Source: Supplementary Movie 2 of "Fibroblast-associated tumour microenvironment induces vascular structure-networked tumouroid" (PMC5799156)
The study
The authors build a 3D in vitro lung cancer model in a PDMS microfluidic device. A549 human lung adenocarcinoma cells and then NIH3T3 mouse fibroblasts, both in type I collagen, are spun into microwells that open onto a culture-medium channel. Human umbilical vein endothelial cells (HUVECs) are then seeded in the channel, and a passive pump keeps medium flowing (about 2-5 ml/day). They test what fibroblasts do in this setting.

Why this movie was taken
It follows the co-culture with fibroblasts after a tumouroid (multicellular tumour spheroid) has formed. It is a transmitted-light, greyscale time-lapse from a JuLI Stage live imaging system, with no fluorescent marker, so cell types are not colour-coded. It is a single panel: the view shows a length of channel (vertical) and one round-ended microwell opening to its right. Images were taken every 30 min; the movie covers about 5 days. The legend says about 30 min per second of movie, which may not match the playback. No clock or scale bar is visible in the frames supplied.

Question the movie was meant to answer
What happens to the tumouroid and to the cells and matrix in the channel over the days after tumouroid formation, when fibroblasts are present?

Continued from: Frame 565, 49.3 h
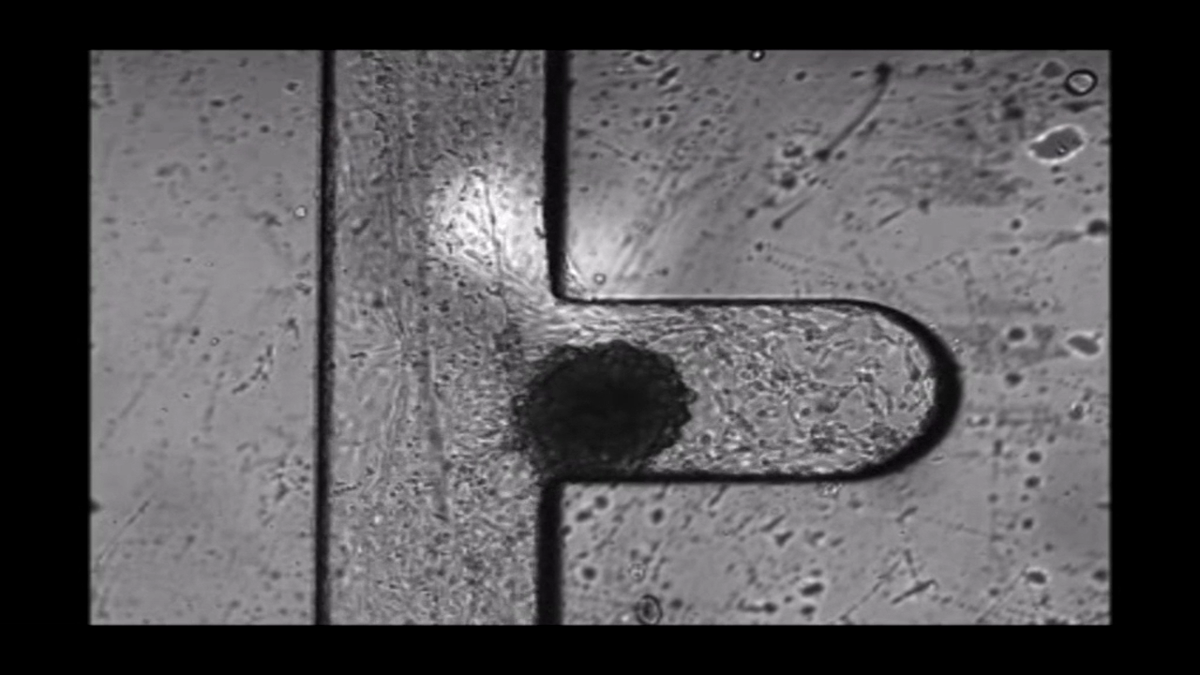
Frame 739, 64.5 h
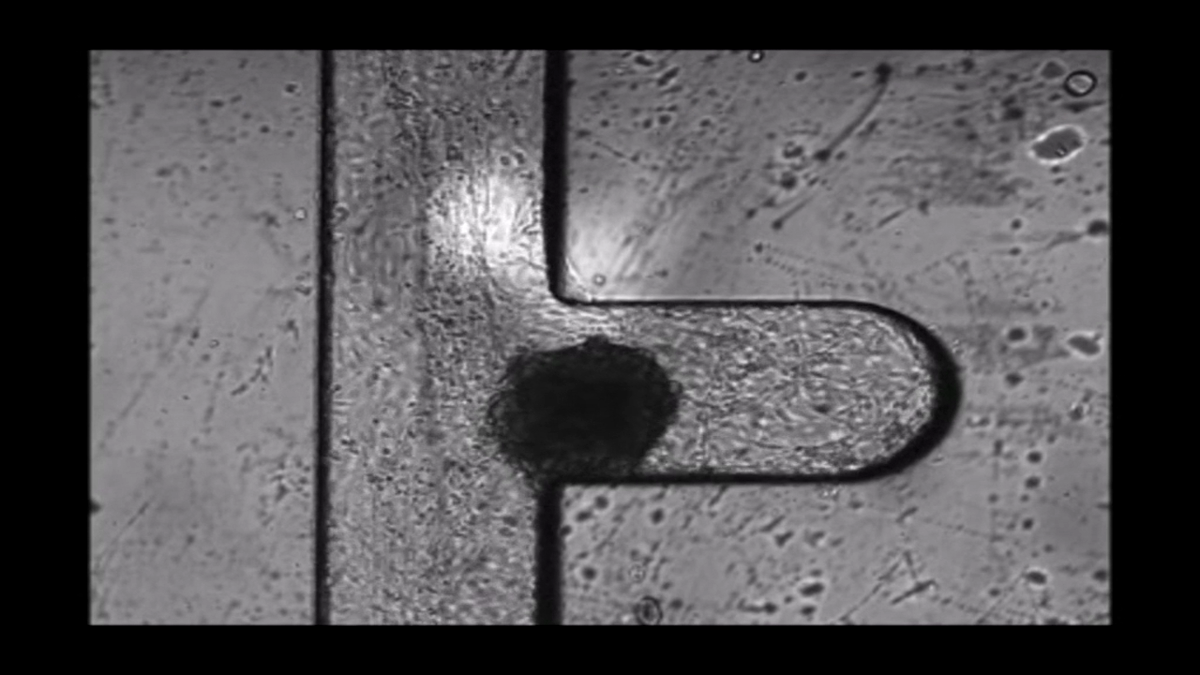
The channel's cell layer narrows steadily and the tumouroid moves out with it. The strand and the opposite cord close from about 45% to about a third of the channel's width by 64 h, and the cells between them drift inward from both sides, faster than in any earlier interval. The strand stays traceable in the upper channel although dense granular cells now surround it. Contraction of a cell-and-collagen sheet into a central band would explain this, though no lumen, endothelial identity or collagen can be read here.

The tumouroid's channel-facing margin advances about 10% of the channel's width, about twice as far as its inner edge retreats, so it also adds cells, spreads or flattens; A549 division could contribute. The clump on the strand, still separate at about 54 h, is overtaken by this margin and has probably joined the tumouroid, or now lies beneath it.

Stromal cells in the well crowd together, replacing separate, slender cells with a dense layer of finer spindles, in places curving in swirls, probably as NIH3T3 fibroblasts divide toward confluence. Beside the tumouroid this layer barely drifts, whereas parallel cells in the upper mouth move toward the channel, so a pull from the channel fits better than crowding from behind.

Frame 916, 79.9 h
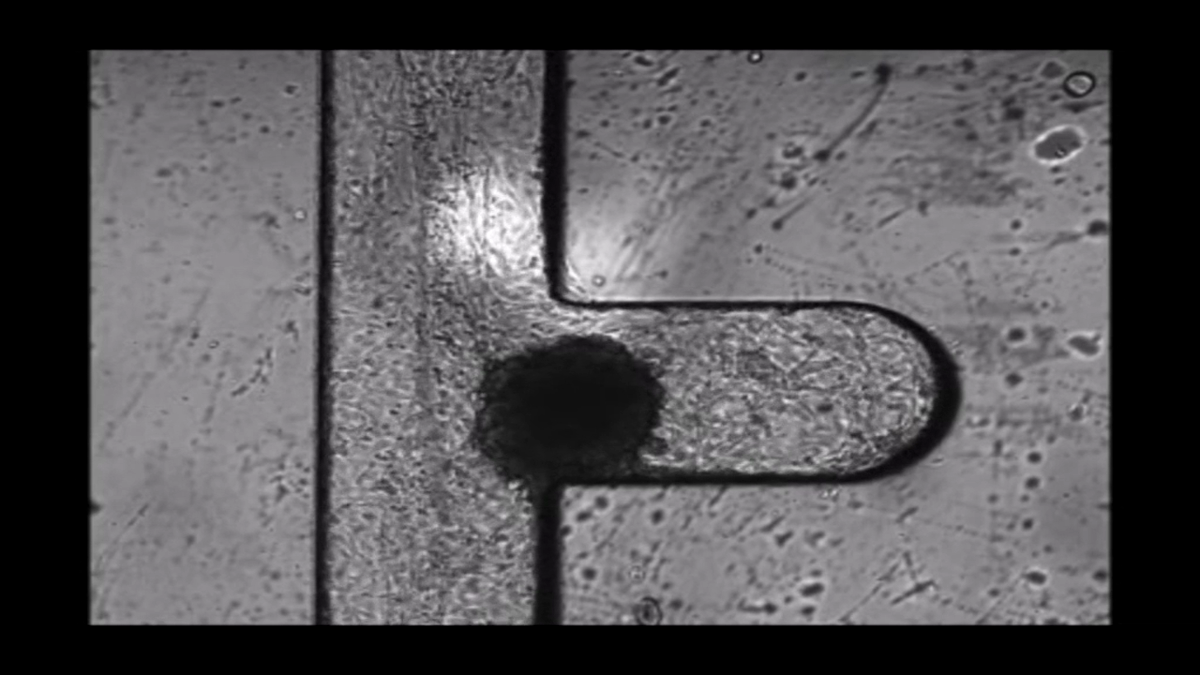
The tumouroid now creeps toward the channel nearly as a unit, its inner edge leaving the well about as far as its channel-facing margin advances. Translation dominates, although the silhouette still gains about 8%, partly through cells low in the mouth, so cells are probably still being added or spreading. The creep is gradual, with no sudden release. Near the lower wall, the inner edge lags as a short foot with a few small dark lobes, probably cells still adhering there while the main mass moves on.

Its channel-facing rim changes from loose, lighter lobes to a denser, finely scalloped border without obvious dispersal of cells, so marginal cells are probably piling up or packing together.

The strand continues to shift toward mid-channel, more slowly, and downstream of the mouth a cord also starts to move in from the opposite wall. The narrowing of the channel layer is therefore extending past the tumouroid.

The dense stromal layer fills the vacated space, leaving no gap, and spindle cells still curve through the upper mouth, so fibroblasts probably link well and channel there. Cells just inside the well drift slightly away from the tumouroid, if anything, so they probably fill the space rather than push the mass.

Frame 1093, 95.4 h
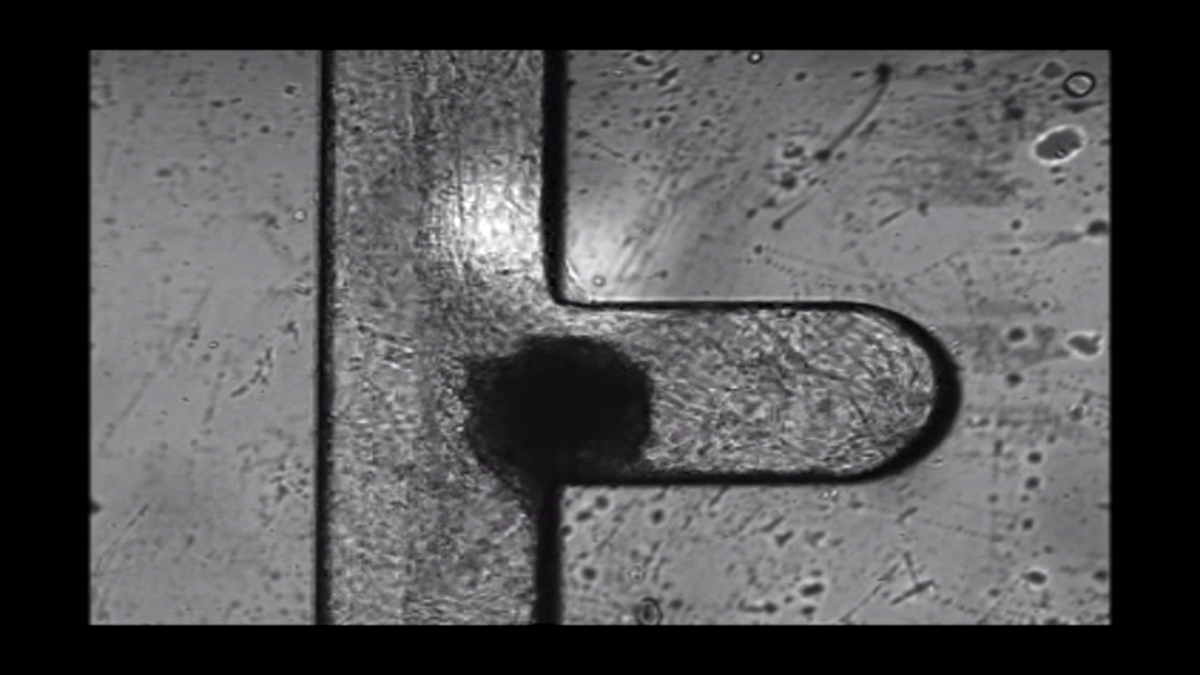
The tumouroid continues its slow channelward creep, its channel-facing margin moving a little further than its inner edge. The lobed foot near the lower wall persists to about 85 h, then merges into a smoother inner edge, so these lagging cells were probably drawn in rather than left behind. A dark wedge of cells thickens around the lower corner along the channel wall, probably A549 cells spreading there, perhaps with fibroblasts among them. The channel-facing rim looks more uniformly opaque, but the whole culture is in softer focus, so this need not mean new cell layers. No cells clearly disperse into the channel.

The cell layer in the channel keeps drawing together. The strand moves further toward mid-channel, and downstream of the mouth the cord near the opposite wall moves in faster than before, by about 10% of the channel's width.

In the well, the swirling stromal layer gives way to longer spindles, many oblique and some pointing at the tumouroid's inner edge. These are probably fibroblasts aligning along matrix or cells stretched as the mass withdraws. Cells near the tumouroid drift toward the blind end, opposite to the creep, which argues against a push from behind; shape and drift alone cannot measure force.

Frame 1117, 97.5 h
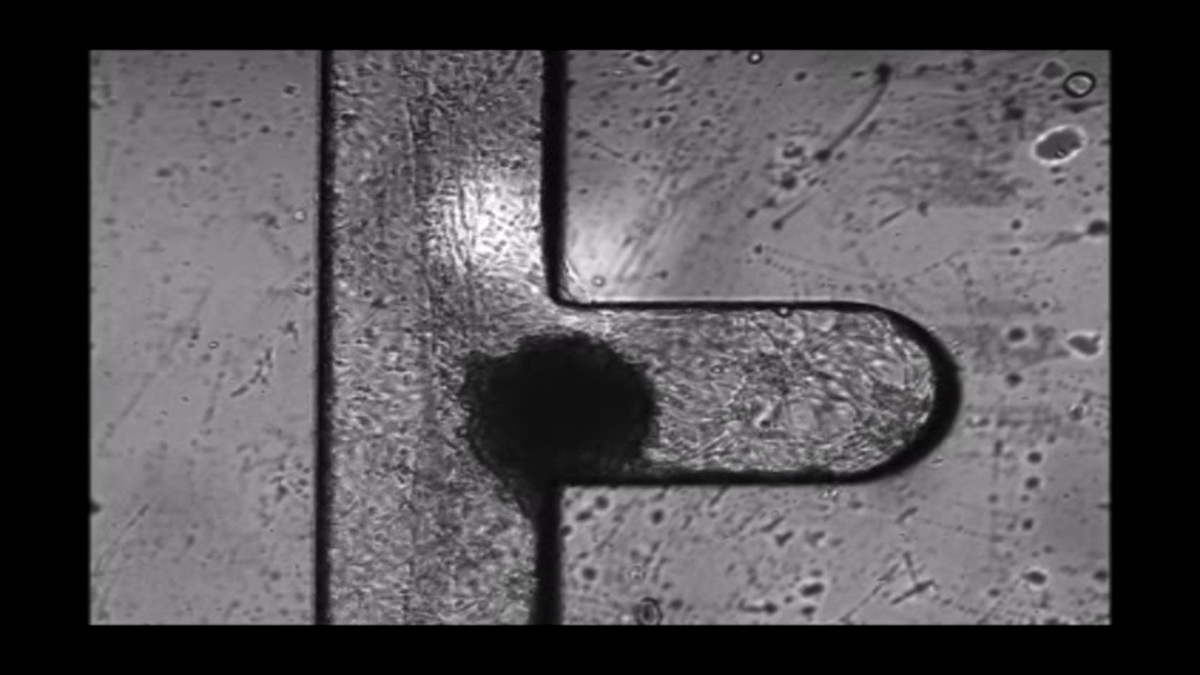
The tumouroid holds its place at the well mouth; its inner edge and channel-facing margin shift too little over two hours to separate from focus. Its creep therefore still acts over many hours, and the dark wedge of cells at the lower corner keeps it in contact with the channel wall.

The scalloped rim of small lobes is distinct again as focus sharpens, so the marginal cells kept their arrangement. No cells visibly leave this rim for the channel. In the upper channel, long parallel cords are sharper too, near mid-channel and leading toward the tumouroid.

The stromal layer in the well is the active part. Its cells rearrange from fairly even oblique spindles into uneven clusters, with curved cells around small, paler gaps in the middle of the well. Probably NIH3T3 fibroblasts are shifting their adhesions and bunching locally, although sharper focus exaggerates the contrast. Because the oblique alignment is so short-lived, it is weaker evidence for sustained tension on the tumouroid. Parallel cells still curve through the upper mouth.

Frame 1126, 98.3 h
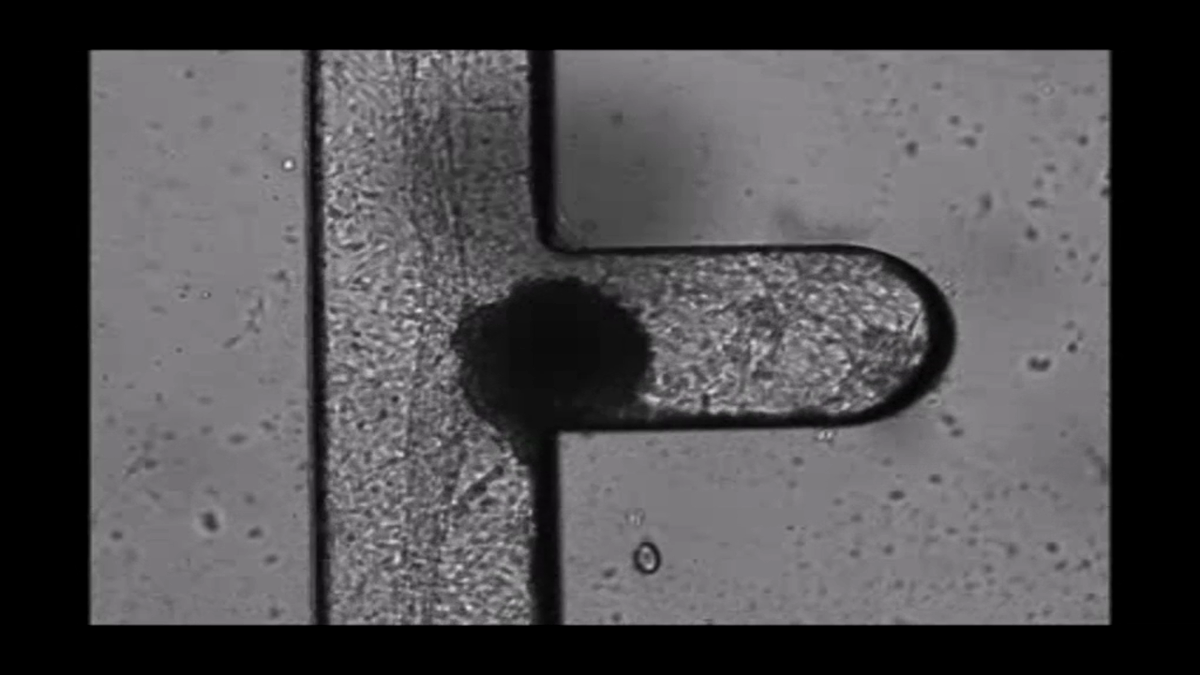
The tumouroid comes through another probable recording break still anchored at the well mouth. Nothing moves until the whole device shifts in view, with new focus and lighting, so the true gap may exceed the label and rates across this step are unsafe. Against the walls, the inner edge is almost unchanged and the channel-facing margin at most slightly further out. The mass keeps its lobed border and the wedge of cells at the lower corner, so its attachments withstood any handling, with no clear sign of detachment or collapse.

The stromal cells still fill the well, but look shorter and more granular, and the pale gaps are less distinct. Probably fibroblasts have rearranged or divided, though focus could explain much of this. Parallel cells in the upper mouth are no longer resolved, which need not mean lost alignment.

In the channel, long cords run lengthwise past the tumouroid's tip, with dense cells around them. Below the mouth, an oblique strand, already faint before the shift, leaves the wedge and bends into these cords. It is probably the edge of the drawn-together layer, attached at the wedge, so the tumouroid seems to be fastened into the side of this central band.

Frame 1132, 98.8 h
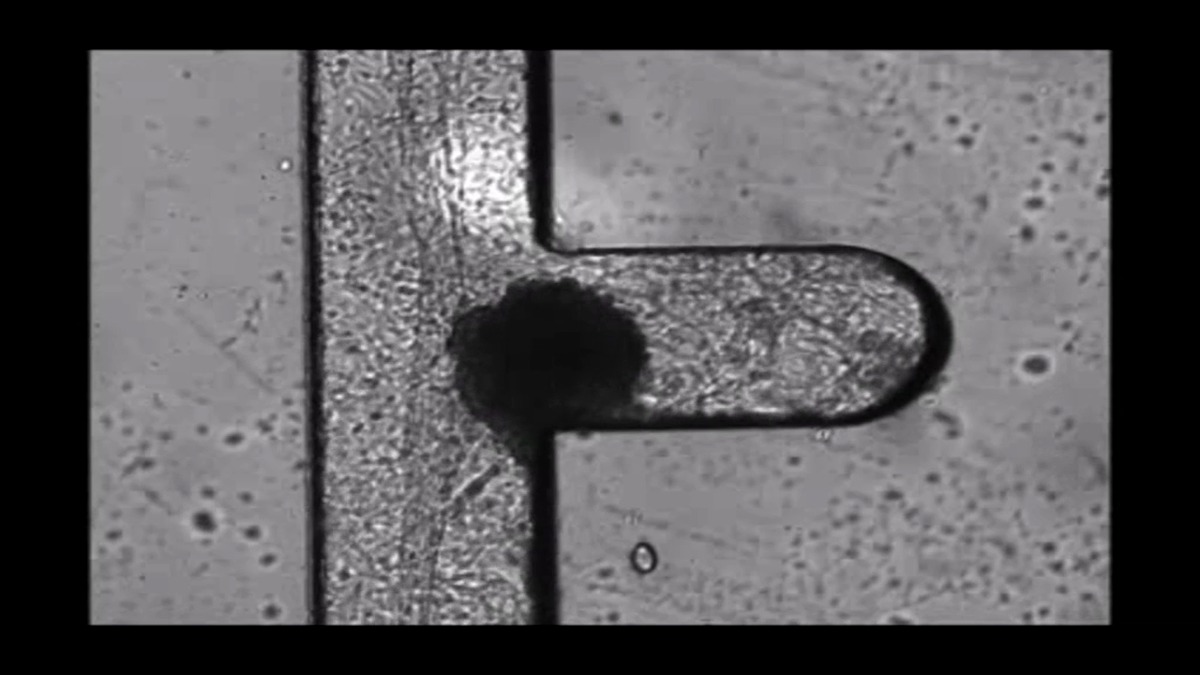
The tumouroid stays put through another abrupt change in focus and lighting, perhaps a second short recording break. Measured against the well walls, its inner edge, channel-facing margin and wedge at the lower corner have hardly moved, so its attachments still hold and no cells visibly leave the lobed rim.

In the well, the stromal cells again resolve as slender, curving cells around paler patches, with a denser cluster near the rounded end. The shorter, granular look I described at 98.3 h was therefore probably mostly focus, not fibroblasts dividing or retracting. Elongated cells are also faintly visible again through the upper mouth, so that contact between well and channel probably never disappeared.

Two parallel cords now stand out along the channel, about a fifth of its width apart in the upper channel. The one nearer the well reaches the tumouroid, and below the mouth the oblique strand leaves the wedge to run alongside the other. Together they outline a narrow, continuous band with the tumouroid set into its side. It could be a cord of cells and collagen or the walls of a tube; without a visible lumen or an endothelial marker, the two cannot be told apart.

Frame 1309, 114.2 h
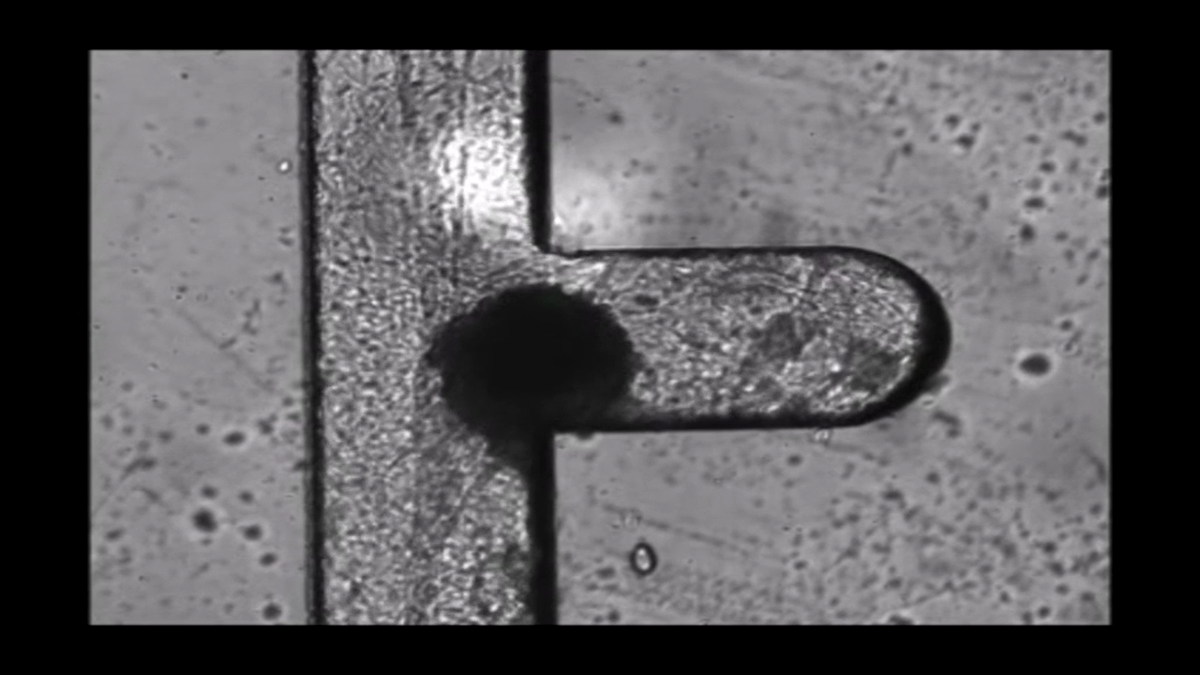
The tumouroid resumes its gradual creep toward the channel, its margin advancing about 7% of the channel's width and its inner edge retreating by nearly as much. Its silhouette does not grow, shrinking slightly instead, so this is mainly translation. A lobe projecting from its channel side is gradually absorbed into a rounder outline by 114 h, probably as marginal cells pack together, and no cells clearly disperse.

Elongated cells stand out through the upper mouth, fanning from the well around the corner into the channel, so that stromal bridge persists; it shows no net drift toward the channel now. Deeper in the well, stromal cells gather into two dense clusters, one central and one near the rounded end, with curved spindles around them. Cells near the tumouroid drift toward them, away from the moving mass, so fibroblasts are probably bunching there rather than pushing it. A small dark body beside the inner edge stays from about 107 h, perhaps a cell clump or debris.

The paired cords in the upper channel stop closing and shift together toward the well side. The oblique strand below becomes a thinner border that still runs from the wedge into this band, so it remains a possible anchor.

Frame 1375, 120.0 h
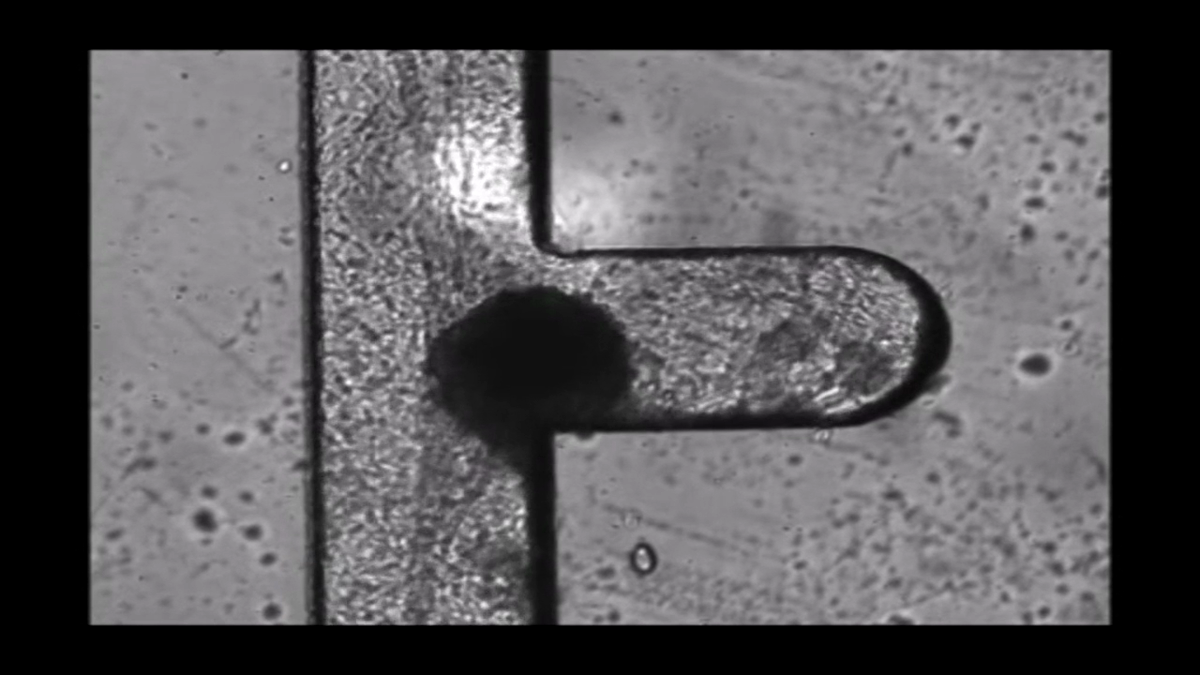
The tumouroid nearly stalls at the channel tip while its flank remodels. Its tip and its inner edge each move only about 1–2% of the channel's width, and its silhouette shrinks slightly. The tip now touches the cord that lies farther from the well, so it reaches right across the narrow band in the channel; this may help to stop it, but nothing here tests that. From about 117 h the rounded upper flank flattens into a straighter slope running to a blunt tip, and this shape persists. Marginal A549 cells are probably rearranging their contacts, or stromal cells are drawing that side taut. The rim stays lobed, with no clear dispersal of cells.

Elongated cells fanning through the upper mouth gradually lose definition to a more granular layer, though the space stays occupied. These are probably fibroblasts shortening or becoming crowded, with some effect of focus. The two dense clusters in the well persist, and a few spindles become conspicuous near the rounded end. The small dark body beside the inner edge fades, so it was not a lasting structure. Below the wedge, the border of the channel band becomes indistinct among dense cells, while the wedge still ties the tumouroid to the wall.

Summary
A549 carcinoma cells form a cohesive tumouroid at the well mouth, surrounded by a mobile stroma, probably mostly NIH3T3 fibroblasts. The companion movie shows how it arose: the cell-laden gel contracted off the well walls, and its free edge became the strand beside the tumouroid. After a probable recording break at 3.9 h the tumouroid is about a quarter larger and reaches deeper into the well. It creeps slightly by 12.3 h, pauses until about 28 h, then moves steadily into the channel. Between 4.5 and 120 h its inner edge retreats by about two-fifths of its initial length and its channel margin advances about three-fifths; its silhouette grows by roughly half to two-thirds by 97.5 h, then shrinks slightly. Over the same days the channel's cell layer draws together. Its two edge cords close from nearly three-fifths of the channel's width (4.5–27 h) to about 45% at 49 h and a fifth at 99 h, leaving a narrow band with the tumouroid set into its side. The well stroma becomes dense by 64.5 h and bunches into two clusters by 114 h. The tumouroid nearly stalls between 114 and 120 h, still attached and without clear cell dispersal.

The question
The movie answers this partly. The tumouroid survives, grows in silhouette and moves into the channel as a cohesive body: compare 4.5, 49.3, 97.5 and 120.0 h. In the channel, a broad layer narrows into a central, cord-edged band from about 28 h: compare 27.5, 49.3, 64.5 and 98.8 h. The legend calls the outcome a vessel-like tubular structure, and this band is the best candidate. No lumen, perfusion or endothelial marker is visible, so a tube cannot be told from a solid cord. The narrowing suggests matrix contraction, but collagen itself is not visible, and unlabelled cells cannot be assigned reliably to HUVECs, fibroblasts or A549. Without a fibroblast-free comparison, fibroblasts cannot be shown to cause the narrowing or the movement. Recording breaks at 3.9 and about 98 h also limit rates.

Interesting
First, the tumouroid's main movement begins as the channel layer starts to narrow. The cords move inward from both sides, cells in the upper mouth drift channelward until about 64 h, and cells behind the tumouroid do not follow it. This favours a pull from the channel over crowding in the well. I am confident of the movements, less so of the force. Labelled fibroblasts, beads in the collagen, laser cutting of the strand and myosin inhibition would test it.

Second, the tumouroid extends a wedge along the channel wall at the lower corner, and the border of the channel band runs into it. This could be local A549 spreading, or stromal cells anchoring the mass. I am fairly sure of the wedge, unsure of its cells. Separately labelled lines, CD31, E-cadherin and vimentin staining, and perfused dye for a lumen would identify the wedge and the band.

Third, the well's dense stroma gathers late into two dark clusters (114–120 h), with nearby cells drifting toward them and away from the tumouroid. Contracting fibroblasts with collagen, or piling up past confluence, could explain them; my confidence is moderate because focus varies. Collagen imaging by second harmonic generation, with nuclear labels and proliferation and death markers, would distinguish these.

